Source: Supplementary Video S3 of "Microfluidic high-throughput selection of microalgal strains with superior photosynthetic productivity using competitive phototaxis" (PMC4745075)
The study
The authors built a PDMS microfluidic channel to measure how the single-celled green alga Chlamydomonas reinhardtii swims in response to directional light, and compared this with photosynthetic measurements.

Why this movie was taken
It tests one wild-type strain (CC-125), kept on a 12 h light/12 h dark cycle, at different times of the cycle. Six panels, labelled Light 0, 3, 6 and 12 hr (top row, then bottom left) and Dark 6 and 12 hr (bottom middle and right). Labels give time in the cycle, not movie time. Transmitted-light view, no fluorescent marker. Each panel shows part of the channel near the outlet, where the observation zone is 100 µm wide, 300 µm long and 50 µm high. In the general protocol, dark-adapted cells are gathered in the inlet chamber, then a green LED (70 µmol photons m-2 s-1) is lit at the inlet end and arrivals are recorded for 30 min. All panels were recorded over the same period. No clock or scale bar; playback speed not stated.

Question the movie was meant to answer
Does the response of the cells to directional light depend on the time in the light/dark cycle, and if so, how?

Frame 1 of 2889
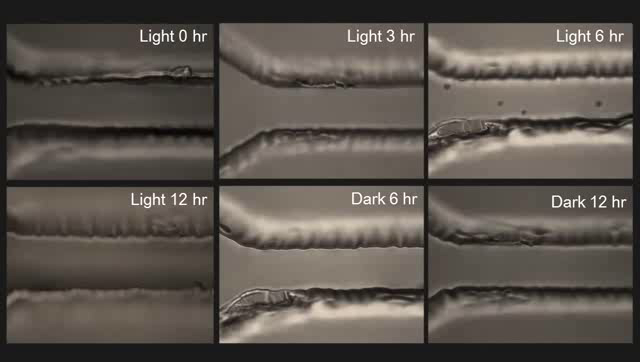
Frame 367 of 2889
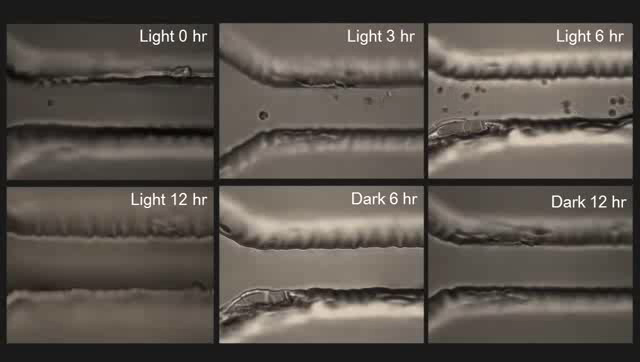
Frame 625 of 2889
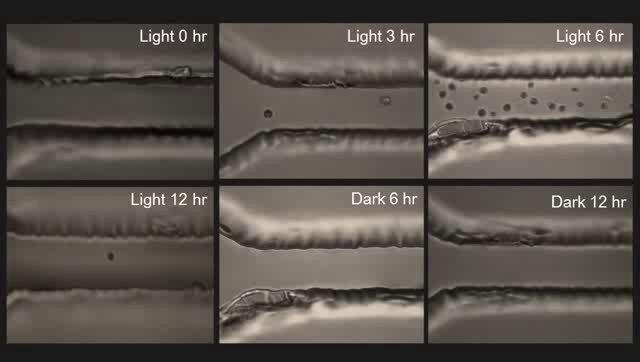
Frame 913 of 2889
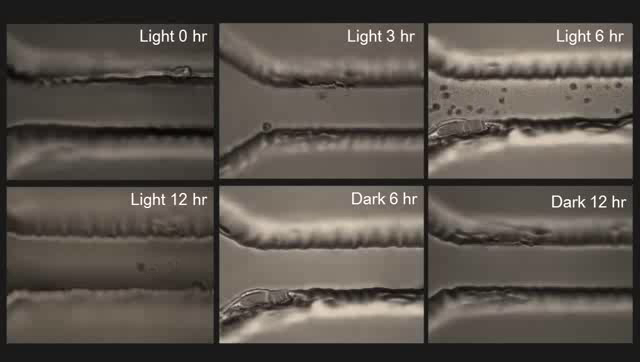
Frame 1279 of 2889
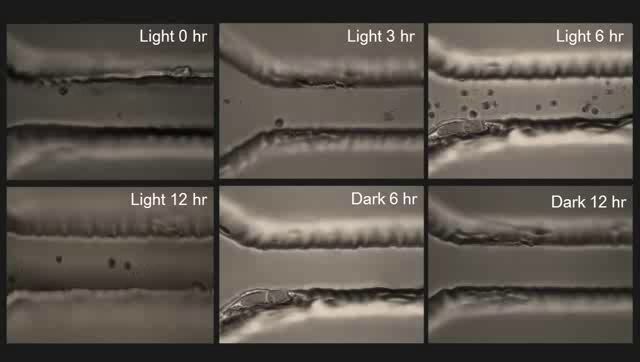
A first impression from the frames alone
Two nominally neighbouring cycle times behave oppositely: Light 0 hr cells arrive and swim fast, Dark 12 hr cells never appear. Seen: Light 0 hr cells are rare at first, then pass mostly in threes to sevens at some of the highest speeds in the movie. No Dark 12 hr swimmer is visible in any sampled frame. In a 12 h/12 h cycle the end of dark and the start of light should be almost the same time. Established: Chlamydomonas divides at night and daughters hatch around dawn, and phototactic sign depends on redox state. Inference: minutes of white light, hatching of daughters or flagellar regrowth could switch the population from silent to responsive. Different cell loading at the inlet is the main mundane alternative.

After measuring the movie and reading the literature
Algae respond at lights-on, not at night's end
In this movie, green algae labelled "start of the light period" swim away from a lamp and through the channel, while none are seen at "end of the dark period", a difference the paper already plots but does not explain.

First, what cannot be tested: no frame shows the inlet, flagella, hatching or the headings of cells that stay behind, and there is no sample minutes either side of lights-on. The cause is therefore open. The movie gives one panel per condition.

The observation itself is real. In the Light 0 hr panel, Chlamydomonas are almost absent for the first third, then swim leftward in waves. Linking cells between sampled frames gave 68-75 leftward crossings per gate against 7-16 rightward; shuffled frames gave 13-19 leftward. The Dark 12 hr panel gave none, with no detection at 6% contrast in 578 frames. The detector recovered 497 of 500 real cell images pasted into that panel, but only 135 of 300 at a quarter of their contrast, so very faint cells could be missed. The 47 weaker Dark 12 hr dips at 4% are stationary, recurring and as common in a cell-free area, so they look like compression.

Two details were overstated. Three to seven cells appear in 191 of 578 Light 0 hr frames, not most. Speed is relative only: a modal step of about 22 px per five frames exceeds Light 3 and 12 hr and lies within the broad Light 6 hr range.

The paper already reports the contrast. Its text says almost no response was detected at the end of the dark phase, citing this movie. Fig S1a plots Light 0 h rising to about 87 cells per minute at 14 minutes while Dark 12 h stays near zero. I found no discussion of the first reader's good point that these labels should nearly coincide in a 12:12 cycle. S1c shows one dawn value and S1b no Light 0 h curve.

The ordered fall through Dark 3, 6, 9 and 12 h, with stated replicates and cell number, argues against mis-loading as the whole cause. Independent support for an end-of-night low is partial: dark-sampled algae retreated least from overhead light, but the end-of-dark difference was not significant (PMC6700132), and another study places the minimum at mid-night (PMC12664618). Hatching and control of phototactic sign are background. Light 0 h being taken after lights-on, or a day earlier in the same culture, is my inference and would also fit.

Verdict: observation confirmed for these two panels, mechanism undetermined, result already in the source paper. What remains is a question about undocumented sampling time, more likely than new biology.

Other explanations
1. Sampling-time or culture-age confound (about 28%): Light 0 h is the first sample of a series and Dark 12 h the last, about 24 h later, so they differ in age, density and nutrients. FOR: sampling schedule undocumented in the passages read; only one dawn value in S1c. AGAINST: cells described as acclimated; the Dark 6 h points at both ends of S1c nearly agree, though these could be one datum drawn twice. Inference. 
2. Unequal inlet loading, or a blocked or unused chip, as the whole cause (about 10%): FOR: the inlet is never shown and the movie has one chip per condition. AGAINST: stated 6,600 cells per analysis, three replicates, graded night decline. 
3. Cell state, a mechanism within the best explanation or rival 1, not a competing share: unhatched daughters, short or absent flagella, or positive phototaxis holding cells in the inlet. FOR: hatching at the start of light is stated in PMC12664618; phototactic sign depends on photosynthesis, circadian rhythm and ROS (PMC8309459). AGAINST: nothing in this movie bears on it; all three give the same empty outlet. 
4. Detection failure (about 1-2%): AGAINST: 497/500 and 300/300 recovered at real contrast. FOR: recovery falls to 135/300 at a quarter contrast, so very faint cells are not excluded. 
5. Light 0 hr cells carried by flow (<10%): FOR: nearly all moved one way and nothing calibrates flow. AGAINST: Fig S3 shows zero arrivals without light, though not on these chips nor for cycle-grown cells.

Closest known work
Nearest: PMC4745075 (source, opened) plots and states the same contrast. Left over as new: only the unremarked point that two labels which should coincide in a 12:12 cycle differ, which is a question, not a result. 
PMC6700132 (opened), nearest independent paper: CC-1021, 16 h light, sampled at 1, 8, 15, 20 and 23 h, lit from above. Dark-period samples retreated less than any light-period sample; end-of-dark (23 h) cells tended to stay most dispersed, not significantly. Same: weak negative phototaxis late at night versus 1 h into light. Differs: bulk column, brighter light, 2 h apart across dawn, small effect. 
PMC12664618 (opened): photoaccumulation fastest at CT6, slowest at CT18, in dim continuous light. Same: high by day, low by night. Differs: accumulation measured, mid-night minimum. States that hatching occurs at the beginning of light. 
PMC8309459 (opened): names circadian rhythm, photosynthesis and ROS as controls of sign; no dawn comparison in passages read. 
PMC12136973 (opened): diurnal expression; notes the circadian oscillator controls phototaxis; no behavioural test in passages read. 
PMC1077506: not available, lead only.

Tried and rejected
Faint cells in Dark 12 hr: 47 dips at 4% in 34 frames, rejected because they are stationary, recur at the same pixels and match the cell-free control count (40). 
Detector blindness: rejected at real contrast by 497/500 and 300/300 spike-ins; not rejected for cells at a quarter contrast or less, 135/300 and 26/300. 
Drift: none in Dark 12 hr, at most 0.05 px in Light 0 hr. 
Frozen still versus live empty footage in Dark 12 hr: inconclusive. 
The Light 0 hr detector also fires outside the channel (21 times in 12 frames at 6%, against 1233 in the channel), so its counts carry some noise. 
Chance linking checked by shuffling frame order: 13-19 leftward against 68-75 real. 
Absolute speed not attempted: no clock, every 5th frame only. 
Other movies: S4 tests mutants, S2 shows the counting software; S1 not opened because it shows a single-cell light switch.

